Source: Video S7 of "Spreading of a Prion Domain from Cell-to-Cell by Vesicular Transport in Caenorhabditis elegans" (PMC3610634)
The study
The authors express NM, the prion domain of the cytosolic yeast protein Sup35, in the nematode Caenorhabditis elegans, to ask how an aggregation-prone protein behaves in a living animal with several tissues. R2E2 is an NM variant with extra oligopeptide repeats, known from yeast to increase spontaneous prion formation.

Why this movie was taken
Other movies use worms expressing R2E2 in body wall muscle; here it is expressed in the intestine only, fused to red fluorescent protein (R2E2i::RFP, vha-6 promoter). The single grey channel is RFP, so brightness reports the tagged protein. Live worms were mounted on agarose pads, immobilised with levamisole and imaged on a Zeiss LSM 510 confocal microscope. The RFP channel was deliberately overexposed to show weak signal, so image quality is low. 161 frames at 0.5 frames per second (one every 2 s, about 5.3 min); played at 20 frames per second. No scale bar, clock or tissue labels in the frames; worm age and orientation are not stated.

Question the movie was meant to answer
Where is intestinally expressed R2E2::RFP found, within and outside the expressing tissue, and how do RFP-positive structures behave over time?

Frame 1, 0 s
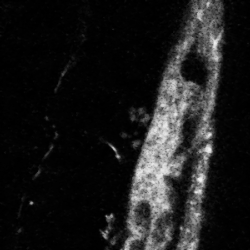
The intestine of *C. elegans* is a tube of about 20 large epithelial cells around a lumen. It takes up nutrients, makes and secretes yolk, and recycles material through abundant endosomes and lysosome-related organelles. Its basal side faces the pseudocoelom, the fluid-filled cavity through which secreted cargo can reach muscle, hypodermis, gonad and the scavenging coelomocytes. Because vha-6 drives R2E2::RFP only in intestinal cells, tagged protein elsewhere would suggest that it left its cell of origin, and the movie can test whether it does and how its carriers behave.

At the start, the intestinal cells hold abundant R2E2::RFP, mostly diffuse and mottled through the cytoplasm, with brighter foci along the narrower wall that could be aggregates or protein-filled organelles. The long dark gap between the two walls is probably lumen; the dim ovals at the lower end may be nuclei, and the black round void a vacuole or more lumen.

Much weaker RFP also lies beyond the intestine, in clusters of rounded bodies beside it, a short curved filament with a bright end, and a broken line of thin segments farther away. These shapes suggest vesicles and tubules in other tissues, perhaps coelomocytes, muscle or hypodermis. One frame cannot identify those cells, show transfer, or exclude gut-like autofluorescence.

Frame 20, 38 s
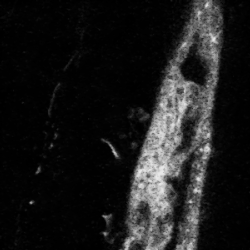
The RFP-positive structures outside the intestine are changing within seconds, while the intestinal wall and an isolated round spot barely shift, so whole-worm movement is an unlikely cause. Along the distant line, the upper thread lengthens and shortens repeatedly, and by 38 s it reaches farther along the line than at the start, with a gap behind it. Farther along, elongated segments have largely given way to small puncta. The short curved filament keeps its place but loses its bright end, splits into two patches at 10–14 s, and is continuous again by 16 s. It then thickens, and its R2E2::RFP is brightest at about 22–32 s, so cargo may be gathering in a wider stretch.

Such behaviour fits flexible membrane tubules carrying R2E2::RFP, probably endosomal or lysosomal, better than rigid protein fibres. Slipping in and out of the thin optical section could mimic some of it, especially as the intestinal texture and nuclei also look different at 38 s.

The intestinal cells remain full of protein, and no carrier is seen leaving them, so transfer remains an inference from location.

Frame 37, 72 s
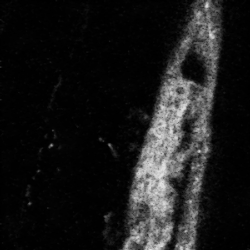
The RFP-positive structures outside the intestine keep remodelling, now mostly from continuous tubules toward fragments. The short curved filament is whole until 48 s. At 50 s, within one 2 s step, a small punctum has separated from a shortened rod. The gap stays dark to about 62 s, then partly fills as the punctum stretches toward the rod at 66–70 s, and is open again at 72 s. The split therefore lasts longer than the earlier brief one, but a thin bridge could still join the pieces. Brightness within the rod also shifts from the end nearer the gut to the end facing the gap, which fits cargo redistributing inside a thin membrane tubule that is pinching or being pulled apart.

Along the distant line, the upper thread joins into one long strand at 44 s, then shortens and fades. Farther along, a compact spot stretches into a short segment by 44 s, then breaks into a chain of puncta, while the brightest end punctum hardly moves.

The clusters beside the intestine also dim and its nuclei blur, while the intestinal cells themselves do not lose brightness. Focal drift therefore explains part of the fading better than bleaching, although it is too gradual to account for the sudden split. The intestinal cells still release no visible carrier.

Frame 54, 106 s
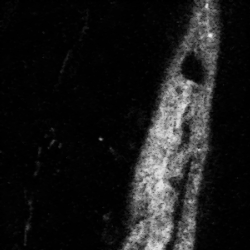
The distant RFP-positive line becomes more tubular again, so the shift toward fragments noted at 72 s was not a lasting trend. Farther along it, the bright end punctum disperses after about 84 s, and by 94–106 s a thin strand extends well past its old position. Puncta in the middle give way to short rods. The upper thread also advances steadily away from them, its trailing end moving as well as its leading end.

Tubules could be extending or sliding along microtubules, but the visible parts spread outward at both ends while nearby clusters fade and the intestinal nuclei blur. Slow focal drift across a curved tissue layer could therefore explain much of this apparent transport, including some earlier lengthening.

The short filament is bridged by a chain of beads at 76 s and clearly parted again by 84 s. Its rod then fades almost completely, while its punctum stays in place and becomes about twice as bright by 94–106 s. Bleaching would dim both, so cargo may be collecting in the punctum, or the rod may be tilting out of focus as the punctum tilts in. The intestinal cells release no visible carrier.

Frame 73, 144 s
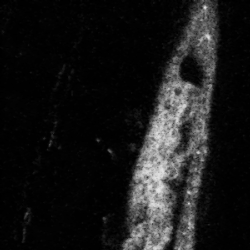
The RFP-positive tubules outside the intestine now show side-by-side and looped shapes. By 112 s the upper thread has given way to two faint parallel strands, which nearly close into a narrow loop at 132–138 s and are beaded and open again at 144 s. Farther along, short rods and puncta are replaced by one straight, segmented strand, and the lowest segment ends in a small loop. Flexible tubules that bend, branch or join could look like this, as could the two edges of a wider compartment; rigid fibres fit less well.

The short filament's rod is almost invisible at 118–124 s, then brightens abruptly at 134 s, so the loss at 106 s was reversible. Its punctum is dimming over the same period but hardly changes at that step, so direct return of cargo from the punctum is doubtful; the rod may have moved or tilted into the section.

The intestinal texture stays nearly the same from about 110 to 144 s, with the nuclei still blurred, and the gut slips sideways by much less than the strands' separation. The focal plane was therefore almost steady, which makes general drift a poorer explanation here than before 106 s. The intestinal cells remain full and release no visible carrier.

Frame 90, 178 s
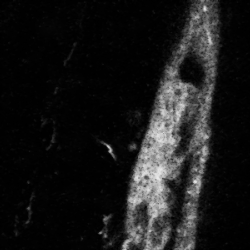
The short filament beside the intestine comes back as one bright, curved, slightly kinked tubule in the same place. Its rod is nearly lost by 148 s and its punctum fades from then to 172 s; a rod returns at 176 s and a continuous tubule at 178 s. The neighbouring clusters sharpen and the intestinal nuclei reappear over the same few seconds, starting at 174 s, so the focal plane most likely jumped back toward its starting position. This weakens my earlier reading of cargo moving between rod and punctum: much of the filament was probably outside the drifted section. It also argues against bleaching or loss of R2E2::RFP. The sudden split at 50 s is less easily explained this way.

Before the jump, the distant line rebuilds. Puncta in its middle join into a strand by 148–150 s, which lengthens and nearly links with the upper thread into one long line at 154–158 s, while the small loop farther along gives way to a strand by 172 s. The intestinal texture hardly changes from 144 to 172 s, so tubules growing or fusing are plausible, although a strand could still tilt into view. The strands at 178 s are shorter and beaded and cannot be matched reliably to those before the jump. The intestinal cells still show no carrier leaving.

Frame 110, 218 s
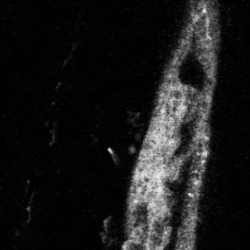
The short RFP-positive filament beside the intestine repeatedly shortens and lengthens, mostly at the end farther from the gut. A gap opens at its kink at 180–182 s, the limb toward the gut is briefly lost at 186–188 s, and the outer end draws back until only a stubby rod and dim tail remain by 198 s. It extends again into a long curve by 208–212 s and then loses that extension within about 4 s; at 218 s it is short once more, with a bright blunt tip and a dim tail. The nearby round body and the intestinal nuclei stay visible throughout, so focal drift explains this less well than it did before 178 s. A membrane tubule that extends and retracts, gathering R2E2::RFP at its tip, would fit, although tilting remains possible.

Along the distant line, the strands become fainter and more beaded, while one punctum in the lowest group holds its place, perhaps as an anchor or branch point.

Inside the intestinal cells, bright foci along the narrower wall rearrange between frames, as mobile vesicles would, but individual foci cannot be followed. Near the tapered end, a bright thread ending in a punctum is visible for most of this interval, resembling threads seen there earlier (64–90 s), which suggests tubular carriers inside the gut too. No release is visible.

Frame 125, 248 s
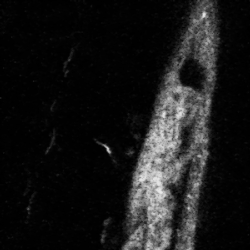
The short RFP-positive tubule outside the gut switches from a pause to sudden elongation. It stays a stubby rod until 238 s, begins to extend at 240–242 s, and by 244–246 s reaches well beyond its former end, away from the gut, as a thin curved strand. The neighbouring round body and the intestinal nuclei remain visible at 244 s, and the extension starts before any clear change of focus, so a general focal shift explains this step poorly. At 246 s the bright outer strand is nearly separate from a dim tail, and by 248 s R2E2::RFP is brightest at a kink near the former tip, with dimmer tubule on both sides. In *Drosophila* muscle, lysosomal tubules that need microtubules extend, retract, divide and fuse (PMC4574298), and something similar is probable here, although the new part could have tilted into focus.

The last step is less secure. Along the distant line, faint beads give way to smoother rods at 248 s, but the round body and nuclei blur over 244–248 s, and the thread in the intestine's tapered end dims while its punctum remains. A renewed focal drift could account for these changes. The lowest group's punctum still holds its place, and the intestinal cells show no release.

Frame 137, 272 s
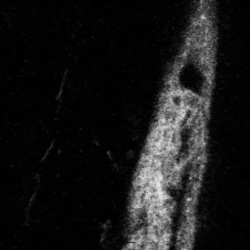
The short tubule beside the gut keeps its path but loses its continuous R2E2::RFP signal. At 252–254 s its limb toward the gut brightens while the new outer extension fades. By 260 s a gap parts an outer remnant from the rod, and by 272 s three faint pieces lie along the old curve. The extension has therefore not simply retracted. The tubule may be thinning, beading or redistributing cargo, but the intestinal nuclei blur and the clusters fade again, as they did before 178 s. An outer remnant, a gap and an inner rod were also seen then, at 84–144 s, so drift to a plane that misses part of a whole tubule is at least as likely.

Along the distant line, the upper thread straightens from a looped, beaded form into a smooth rod and shifts toward the middle strand, reversing its earlier advance. The middle strand shifts less, in the same direction, and the lowest punctum, my suggested anchor, is lost in a beaded strand. The intestine also creeps slowly this way, so tissue movement and focal change explain some of this, though the thread moves farther. The intestinal cells release no visible carrier.

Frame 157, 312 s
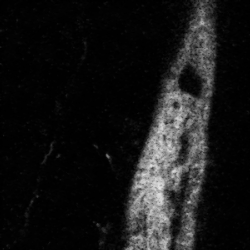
The short RFP-positive tubule beside the gut stays divided for the whole interval. Its central piece brightens again at 274 s, has a blunt head by 278 s and keeps it to 312 s, with a dim tail toward the gut, while the gap to the outer remnant stays open. The intestinal texture changes little from 272 to 310 s while the neighbouring round body fades, so a general refocusing does not explain the returning head. R2E2::RFP has probably gathered in a swollen part of the tubule, or that part has moved into the section. The gap is harder to interpret: the plane is still displaced, and the tubule looked similarly divided in a similar plane before 174 s, so a neck passing out of the section remains as likely as a true break.

Along the distant line, the upper thread dims and breaks up from 286 s and is almost gone by 306 s; a faint strand then appears well beyond its former tip. This could be tubule movement or a different segment entering focus. The middle strand creeps along with the gut and turns from straight to wavy, as a flexible tubule would, and the lowest strand shortens after 292 s.

In the narrower intestinal wall, two bright foci stay almost in place from about 296 to 308 s and dim slightly by 312 s, as stationary or slow-moving compartments would. None is seen leaving.

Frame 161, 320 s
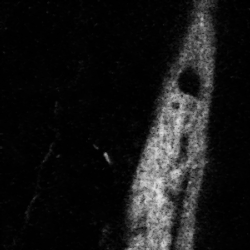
The short tubule beside the gut reconnects and then divides again within seconds. Its bright head dims at 314 s, R2E2::RFP spreads into a curve that nearly closes the gap by 316 s, and at 318 s one thin strand runs from the outer remnant to the tail nearer the gut. By 320 s the signal is again a short, thick rod, with the gap reopened and the tail gone. The divided form that had lasted since about 260 s was therefore temporary, and a lasting break is unlikely. A flexible tubule with a thin neck and shifting cargo would fit, though tilting through focus could contribute.

Along the distant line, the middle strand loses its waviness and dims as a faint thread links it toward the lowest strand; the far upper strand shrinks to a punctum at 316 s, then disappears.

The intestinal cells remain full of protein. The movie thus shows dynamic, probably membrane-bound carriers outside them, but never their release, and the receiving tissue remains unidentified.

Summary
Intestinal cells make R2E2::RFP and hold most of it throughout, as diffuse, mottled signal with brighter foci along the narrower wall (0 s, 178 s) and no loss of overall brightness. Much weaker RFP lies beyond the gut in rounded clusters, a short curved tubule and a distant line of segments. If vha-6 expression is strictly intestinal, this protein probably left the gut, perhaps by secretion into the pseudocoelom and uptake by other cells; transfer of intestinal R2E2 to muscle and coelomocytes has been reported (PMC7464663).

The outside structures change within seconds. The distant strands lengthen, fragment, run in parallel and loop (112–138 s), join into a long line (154–158 s), straighten (272 s) and become thin and wavy (312 s). The short tubule splits abruptly (50 s), largely disappears and returns continuous by 178 s, shortens and lengthens (180–218 s), elongates suddenly (240–246 s), divides (260 s), then reconnects and divides again (314–320 s). Such flexibility fits membrane tubules better than rigid fibres. R2E2 made in worm muscle lies mainly in elongated vesicles of the autophagy and lysosomal pathway (PMC7464663), so a lysosomal identity is likely but not shown here. The focal plane drifts away twice, by about 110 s and again from about 244 s, with a return at 174–180 s. From about 200 s the gut also slides along its axis by about half the width of its dark void. These explain some of the fading and shifting. No carrier is seen leaving the intestine.

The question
The movie answers the question partly. It shows RFP both in the intestine and outside its visible outline throughout. It also shows that many of the outside structures are tubular and dynamic. The short tubule changes most convincingly at 180–218 s and 240–244 s, when the round body and nuclei stay visible, and again at 314–320 s. The distant line changes most convincingly at 112–172 s, when the plane is displaced but nearly steady; its changes at 70–106 s and 244–272 s overlap focal drift.

The movie does not show export or uptake, identify the receiving tissue, or establish a membrane around the protein or its aggregation state. Without a control worm, leaky expression and autofluorescence also remain possible.

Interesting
1. The distant tubules change continually but stay along one narrow path roughly parallel to the gut (0–320 s). They may follow microtubules or lie within one elongated cell, such as muscle or hypodermis. The path is clear; its cause is a guess. Tissue-specific membrane and tubulin markers, with z-stacks and nocodazole, would test this.

2. The short tubule shows an outer remnant, a gap and an inner rod in two separate periods (84–144 s and 260–312 s), both when the focal plane was displaced. Part of the tubule may simply leave the section there. However, the split at 50 s and the reconnection at 314–320 s are too quick for the slow drift, so a persistent neck, or alternating fission and fusion, remains possible. I am moderately sure of the changing signal, but not of the mechanism. Fast volumetric imaging with a LMP-1 or RAB-7 marker, plus photobleaching one side, would separate these.

3. Bright threads recur inside the tapered part of the intestine (0–8 s, 64–90 s, 176–262 s), resembling those outside. Another movie of this study, of intestinal R2E2, shows branched threads rearranging inside the gut cells, which supports tubular carriers here too. Whether these tubules lead to release is a guess. Intestinal organelle markers and photoconvertible R2E2 could test their identity and any later transfer.

